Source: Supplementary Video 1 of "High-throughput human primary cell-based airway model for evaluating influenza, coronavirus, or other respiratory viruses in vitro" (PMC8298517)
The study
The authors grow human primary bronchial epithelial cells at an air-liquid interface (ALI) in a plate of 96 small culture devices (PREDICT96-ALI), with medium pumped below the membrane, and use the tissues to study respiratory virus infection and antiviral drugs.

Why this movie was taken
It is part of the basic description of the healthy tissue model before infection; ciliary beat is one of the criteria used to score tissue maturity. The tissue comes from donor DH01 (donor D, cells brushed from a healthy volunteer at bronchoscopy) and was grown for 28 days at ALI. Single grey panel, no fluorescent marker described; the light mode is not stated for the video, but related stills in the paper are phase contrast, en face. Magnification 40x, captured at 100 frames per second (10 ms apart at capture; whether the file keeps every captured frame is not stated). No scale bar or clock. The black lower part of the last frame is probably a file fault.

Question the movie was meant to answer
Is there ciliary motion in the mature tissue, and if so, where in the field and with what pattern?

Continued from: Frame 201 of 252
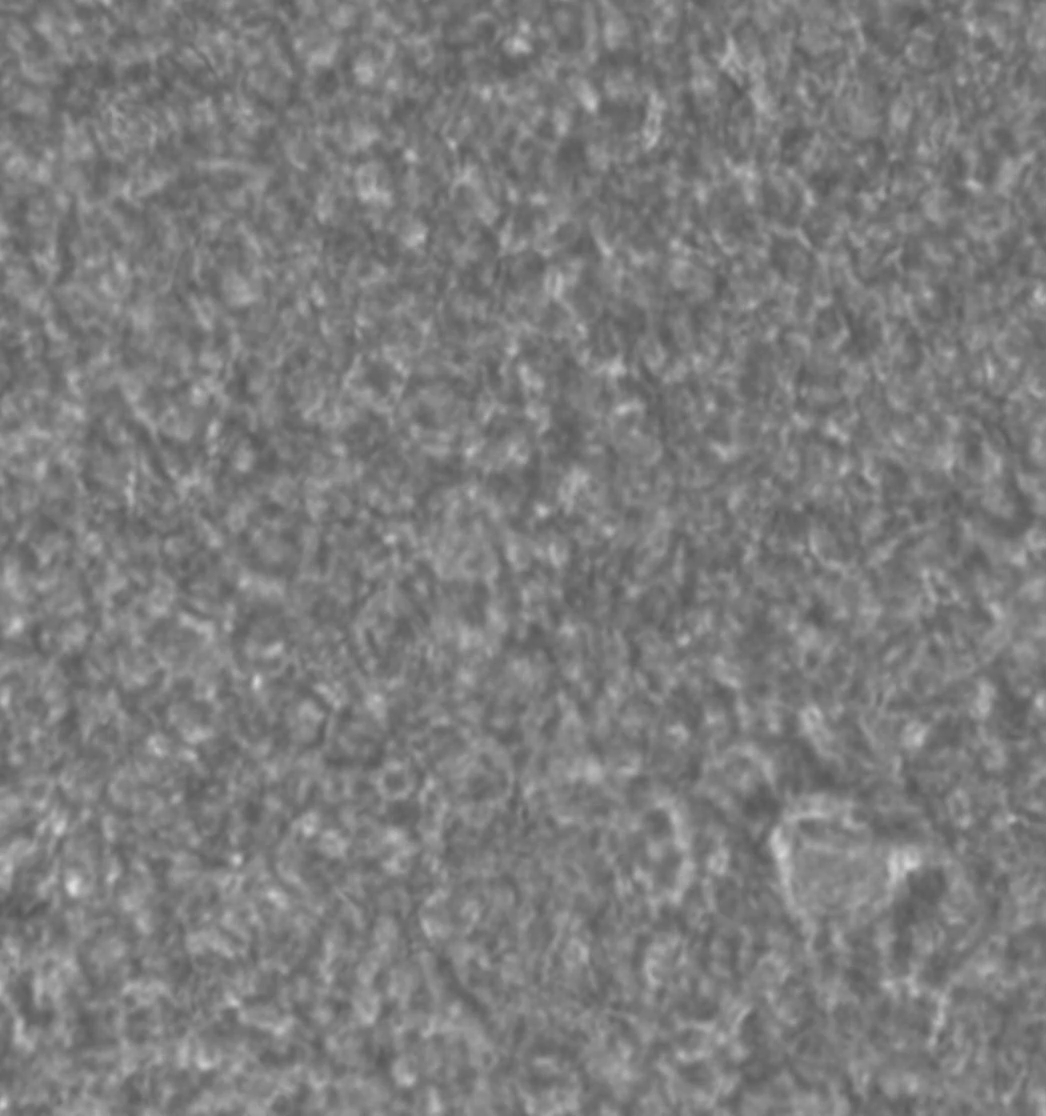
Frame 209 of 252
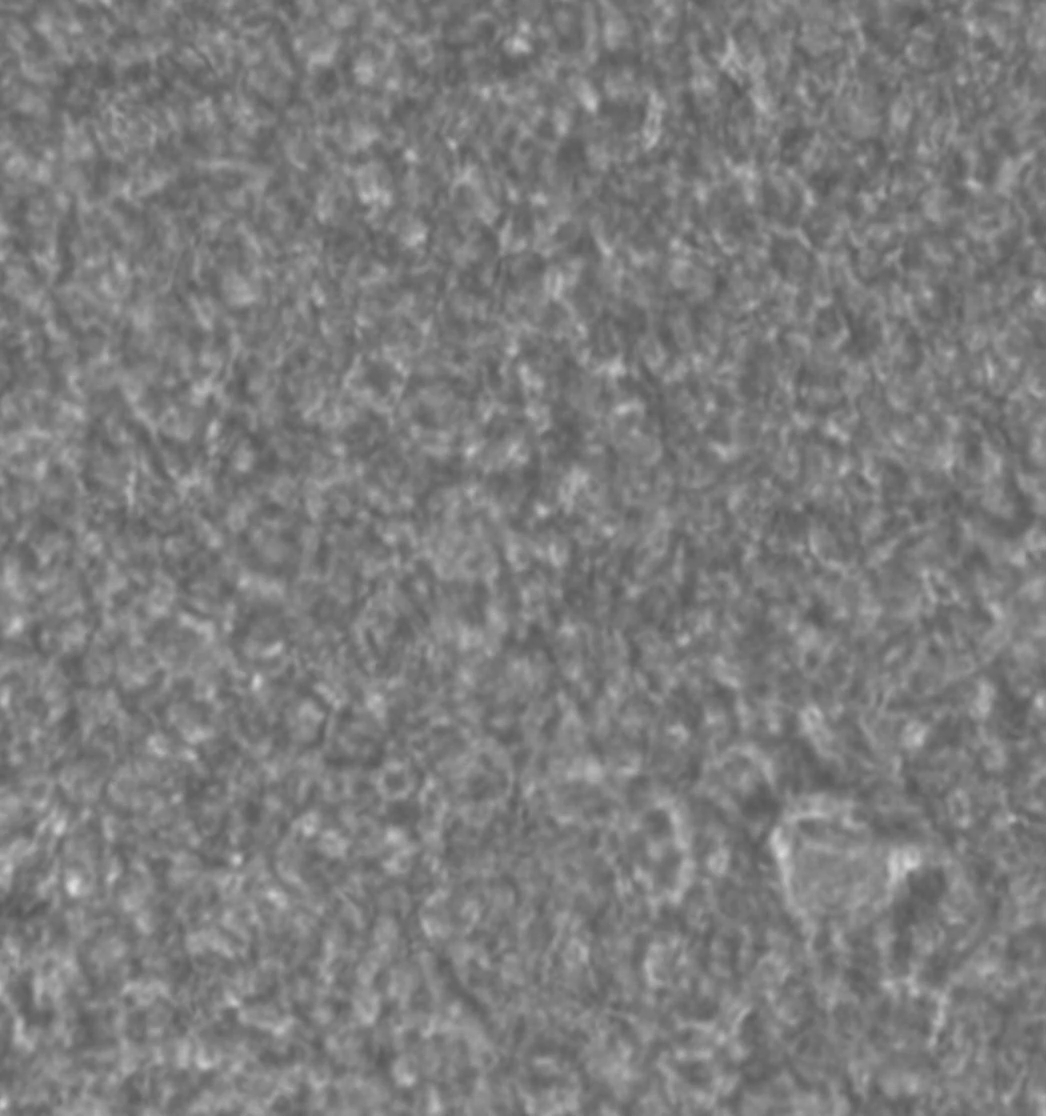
The multiciliated cells keep beating in all the patches, about 1.5–2.6 cycles each over these eight frames, while the forked structure, the bright granules and the large pale body stay fixed. These frames repeat frames 33–41 and add no new strokes.

Neighbouring patches are no closer in rate than distant ones. Each beating cell or small group seems to keep its own rhythm, as expected where non-beating cells separate the ciliated ones and their cilia touch the same mucus only weakly, if at all. Cilia on different cells usually entrain through the fluid and mucus they share, so a sparse layer or thin mucus could explain the lack of a common beat. A shared direction of stroke is possible without a shared rhythm, but direction cannot be read here.

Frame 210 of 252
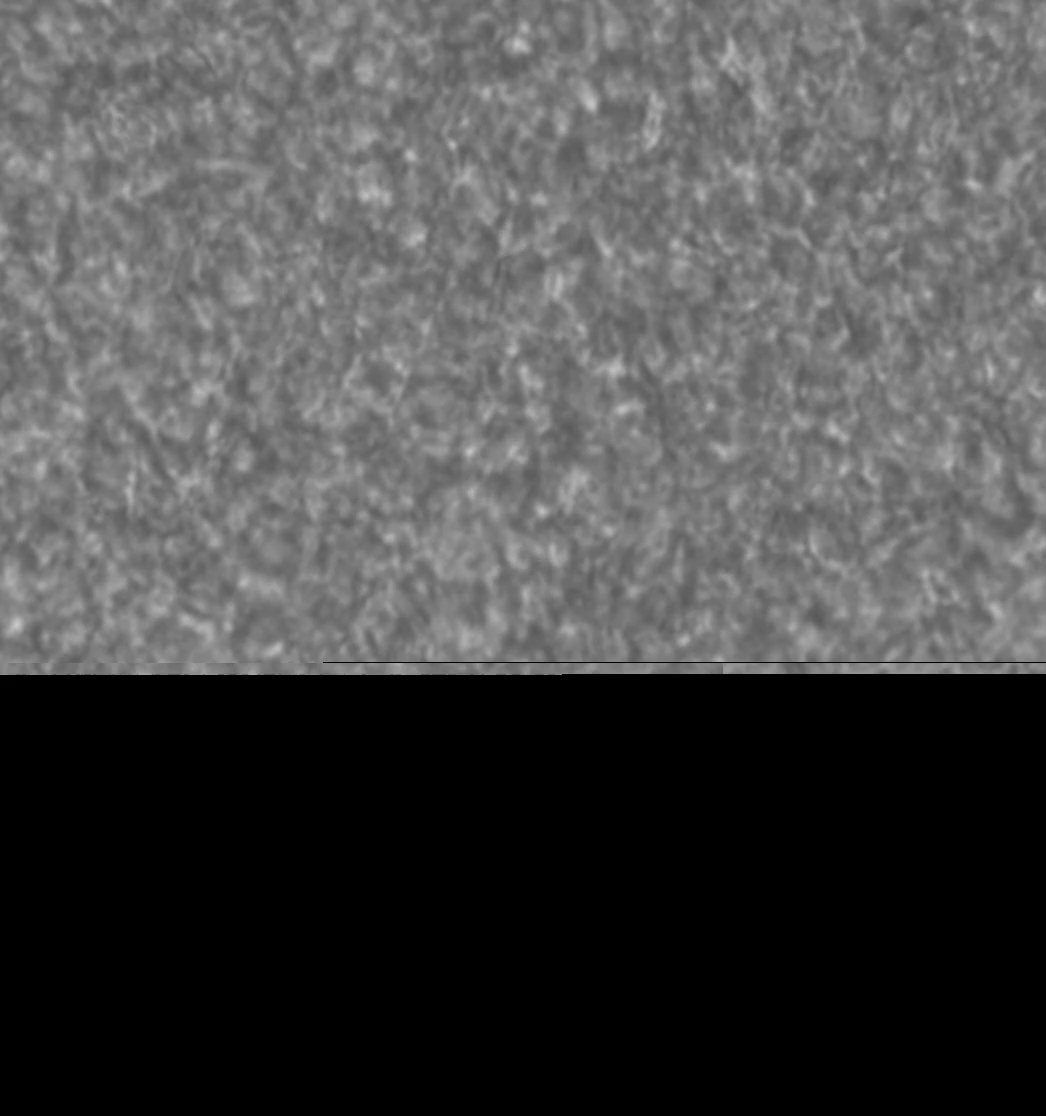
The multiciliated cells move on by about a fifth to a third of a beat in this single step, about 10 ms if every captured frame was kept. Texture in all the beating patches still visible changes about three times or more as much as the surface between, so their activity shows even here. Cells in the visible tissue keep their positions.

The lower tissue, including the large pale body, is lost to the file fault and not to shedding or injury. Its loss at frame 210, five times 42, ends a fifth showing of the clip with no additional strokes sampled, so the evidence for beating still rests on about 0.42 s of living tissue.

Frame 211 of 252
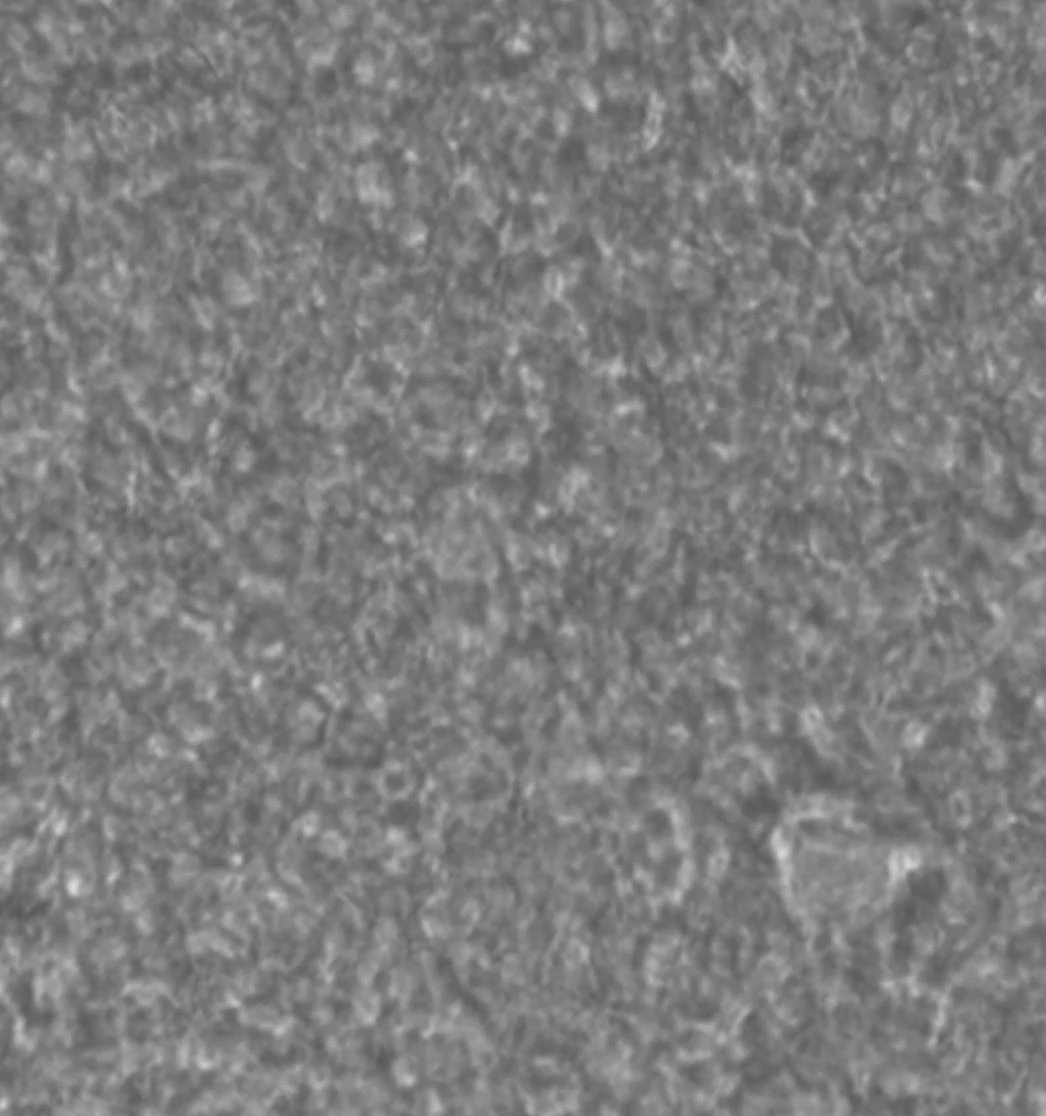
The beating cells appear at yet another pairing of stroke phases, while everything between them lines up. The lower tissue is visible again, with the small ring, the arc-shaped structure and the large pale body in their earlier places, so none of it had been shed. Most of the beating patches in the upper tissue differ across the step by more than the surface around them.

This step returns to the start of the clip for a sixth showing, about 0.4 s back if every captured frame was kept. Cilia are then compared at unrelated phases, and the anchored cell bodies match, which separates what moves in this tissue, the cilia, from what does not.

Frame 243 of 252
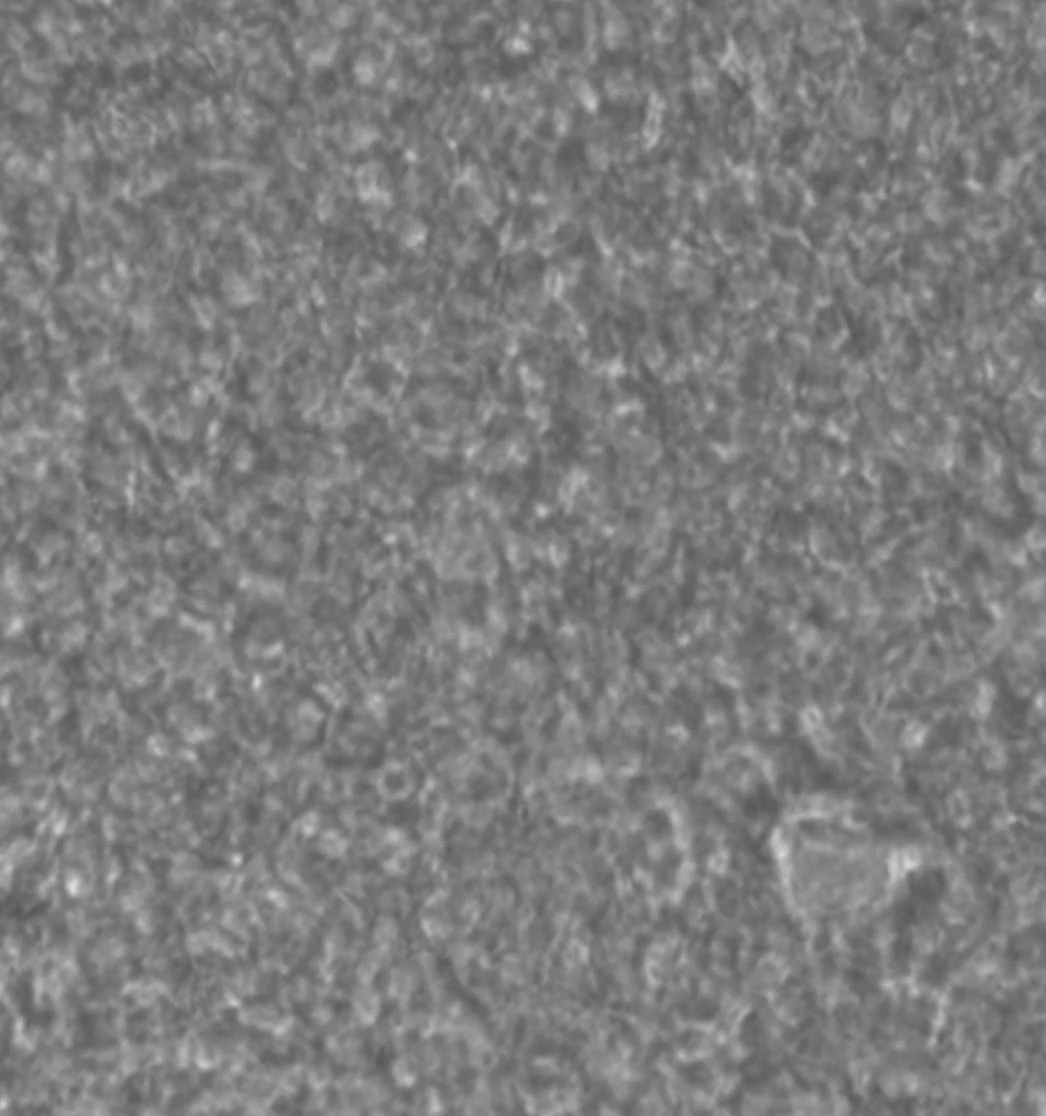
The multiciliated cells beat in the same scattered patches through the sixth showing of frames 1–33, about 6–10 cycles each, and add no new strokes. The cells around the pale rounded patch still beat at different rates, and the most active group still lies beside the large pale body, which does not move itself.

The oblique bars below the pale rounded patch run roughly parallel and hold their place. They could be membrane folds or structures beneath the surface; since they do not swing with the beat, they are weak evidence for cilia leaning in a shared direction. Multiciliated cells do align their basal bodies as they mature, and in other bronchial cultures stroke directions are ordered on one cell and between adjacent ones (PMC5799192), but this view from above does not show the stroke axis.

The forked structure and bright granules beside the bars hold their shape, and no material is transported.

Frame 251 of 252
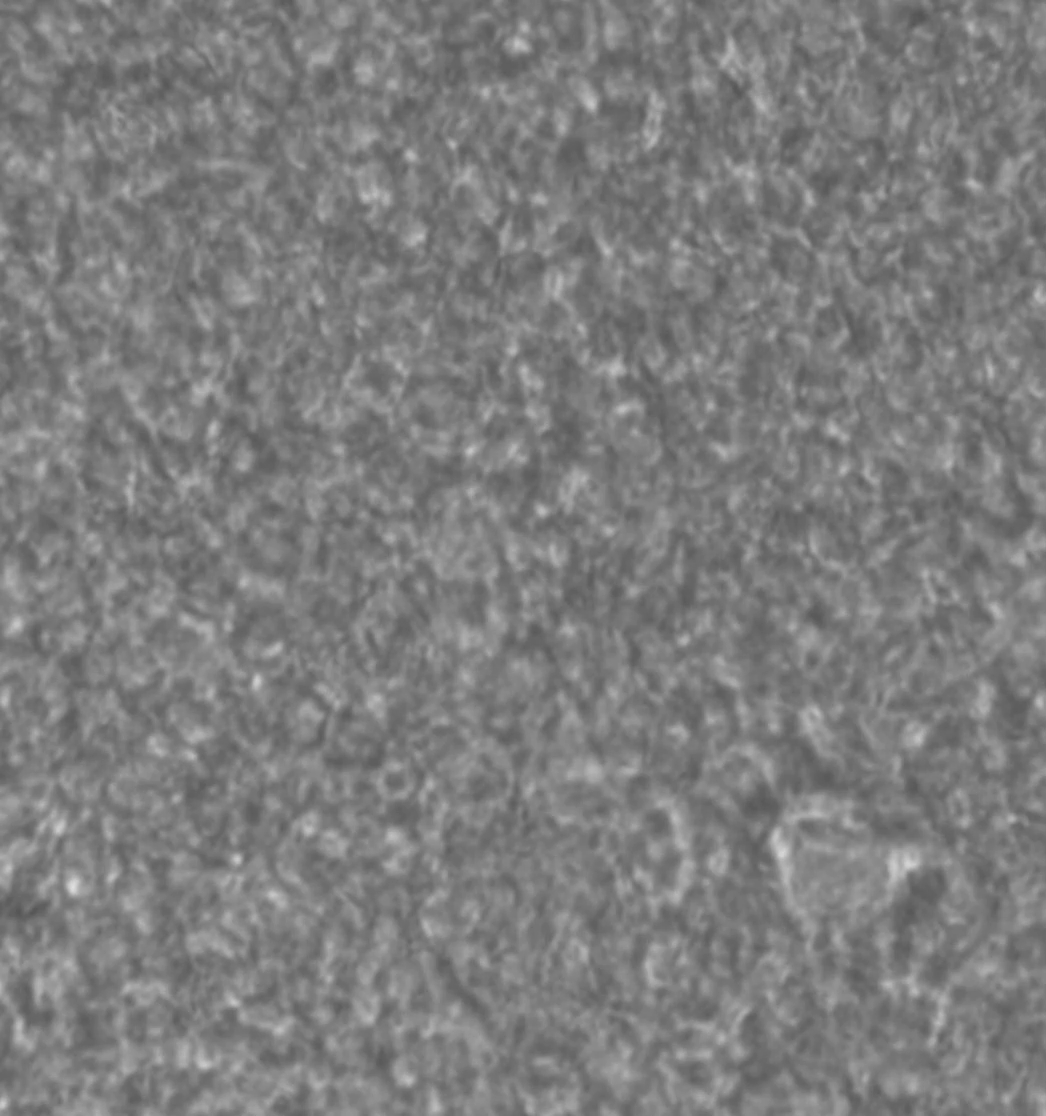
The multiciliated cells are still beating in every patch, about 1.5–2.6 cycles each over these eight frames, which repeat frames 33–41. The forked structure, the bright granules and the large pale body stay fixed.

So the movie's question is answered for presence and place: ciliary motion is present, in at least 38 cell-sized patches scattered over the whole field and covering about a sixth of it. Each patch oscillates every 3–5.5 frames, or about 18–32 Hz if every captured frame was kept; if the file holds only every second frame, the same cells would beat at about 9–16 Hz. The pattern is many local beats at individual rates, without a shared rhythm, a wave across cells or visible transport.

The quiet surface between patches remains ambiguous, because cilia may be absent there, out of focus or too faint. A stain for acetylated tubulin could separate non-ciliated cells from ciliated cells whose beating is not visible here.

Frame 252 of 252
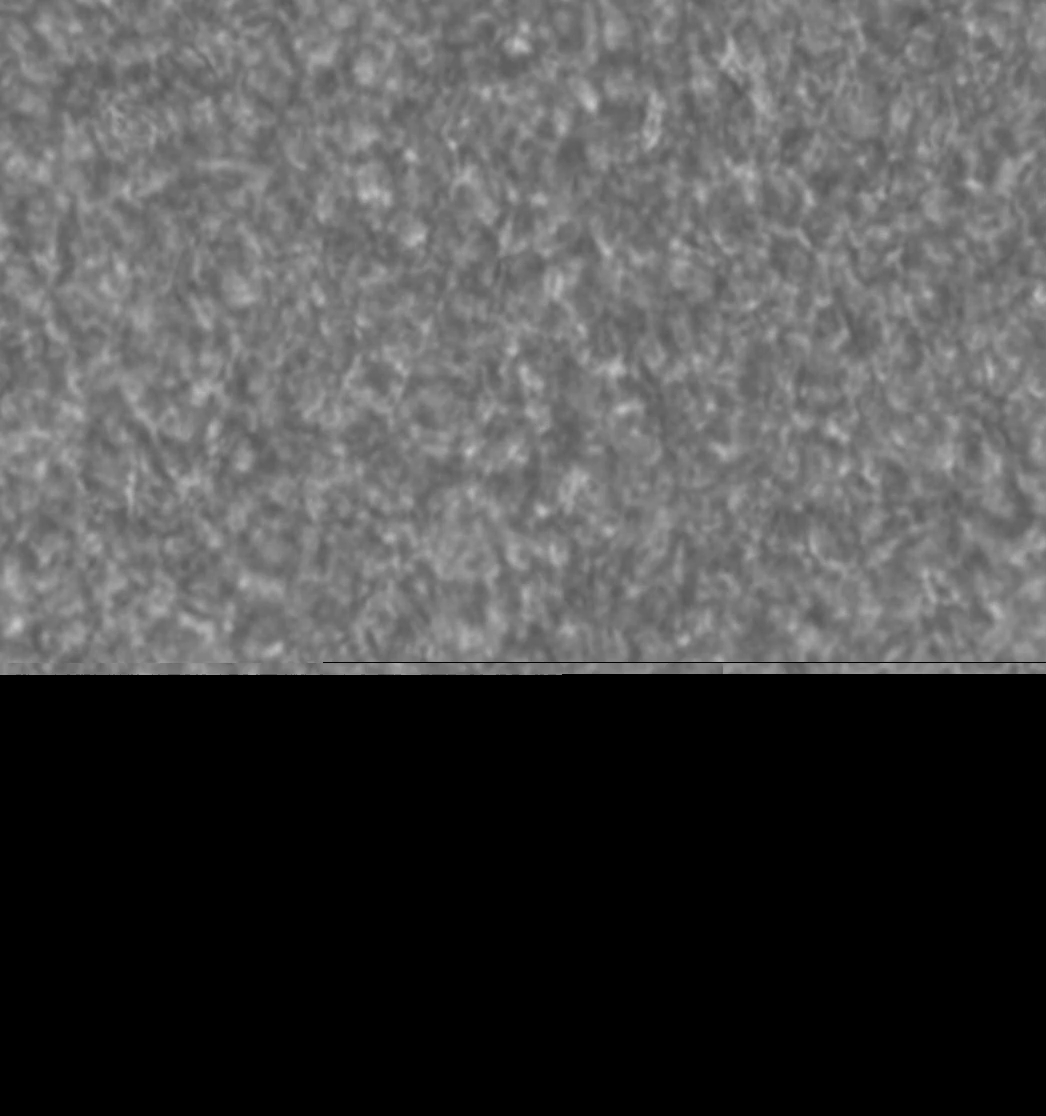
The multiciliated cells take one last part of a stroke, about a fifth to a third of a beat, in this step of about 10 ms if every captured frame was kept. All the beating patches in the tissue still visible change about three times or more as much as the surface between them, and cells there keep their positions.

The lower tissue, including the large pale body, is lost to the file fault and not to detachment or injury. This sixth loss, at six times 42, closes the last showing of one short clip.

The movie therefore ends with clear, widespread ciliary beating in a living, partly ciliated airway layer, and no demonstrated coordination or transport. Beating cilia are one sign of maturity, but about 0.42 s cannot show whether they clear mucus.

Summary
The human bronchial epithelium, after 28 days exposed to air, should combine basal cells that renew it, secretory cells that supply mucus and fluid, and multiciliated cells whose dynein-driven cilia move that mucus. No marker here identifies the cell types, but the multiciliated cells reveal themselves by beating. In at least 38 cell-sized patches, scattered over the whole field and covering about a sixth of it, fine texture oscillates every 3–5.5 frames throughout frames 1–41. Change there is about six times that of the surface between. The layer appears continuous and stays anchored, with no visible cell loss or surface transport. The large pale body does not beat, although the most active group lies beside it. The file shows one 42-frame clip six times: the strokes recur in step in every pass, so later passes add none. The living tissue was observed for about 0.42 s if every captured frame was kept, enough for about 7–13 beats per cell.

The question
Ciliary motion is present, and widespread. It occurs in scattered patches, each probably one multiciliated cell or a few touching ones, from edge to edge of the field; frames 1–41 give all the independent evidence. The oblique bars below the pale rounded patch lie in one of these patches but are themselves fixed. The rates are about 18–32 Hz, median 24, if every captured frame was kept. Other bronchial cultures averaged about 18 Hz (PMC5799192) and brushed bronchial cells about 11 Hz (PMC8469815), so these cilia are fast or the file holds only some of the captured frames, in which case true rates are lower. Neighbouring patches are no closer in rate than distant ones, and no wave travels across a cell or between cells. Stroke direction cannot be read. Quiet areas may lack cilia, or hold cilia that are out of focus or too faint.

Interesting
1. Each patch keeps its own rate, from about 3.1 frames per cycle to the right of the pale rounded patch to about 5.4 at its upper left. That difference is fairly certain, its cause is not: ATP, calcium, cilia length or mucus load could set it. Several seconds of recording at a known frame rate, with a calcium indicator, would test this.

2. Beating cells are scattered among quiet ones. Notch signalling between neighbours, which separates secretory from multiciliated fates in other airway epithelia (PMC10202488), could contribute; I am unsure, because focus also hides cilia. Staining the same field for acetylated tubulin and MUC5AC would map the two fates against beating.

3. Nothing visible is carried along the surface, despite widespread beating. In other bronchial cultures, 20–30% ciliary coverage was enough to circulate mucus across a chamber (PMC5799192), and here it is about 10–22%. Loose particles may simply be missing, or uncoordinated strokes may cancel. Fluorescent beads tracked beside a map of beat phase and direction would separate these.

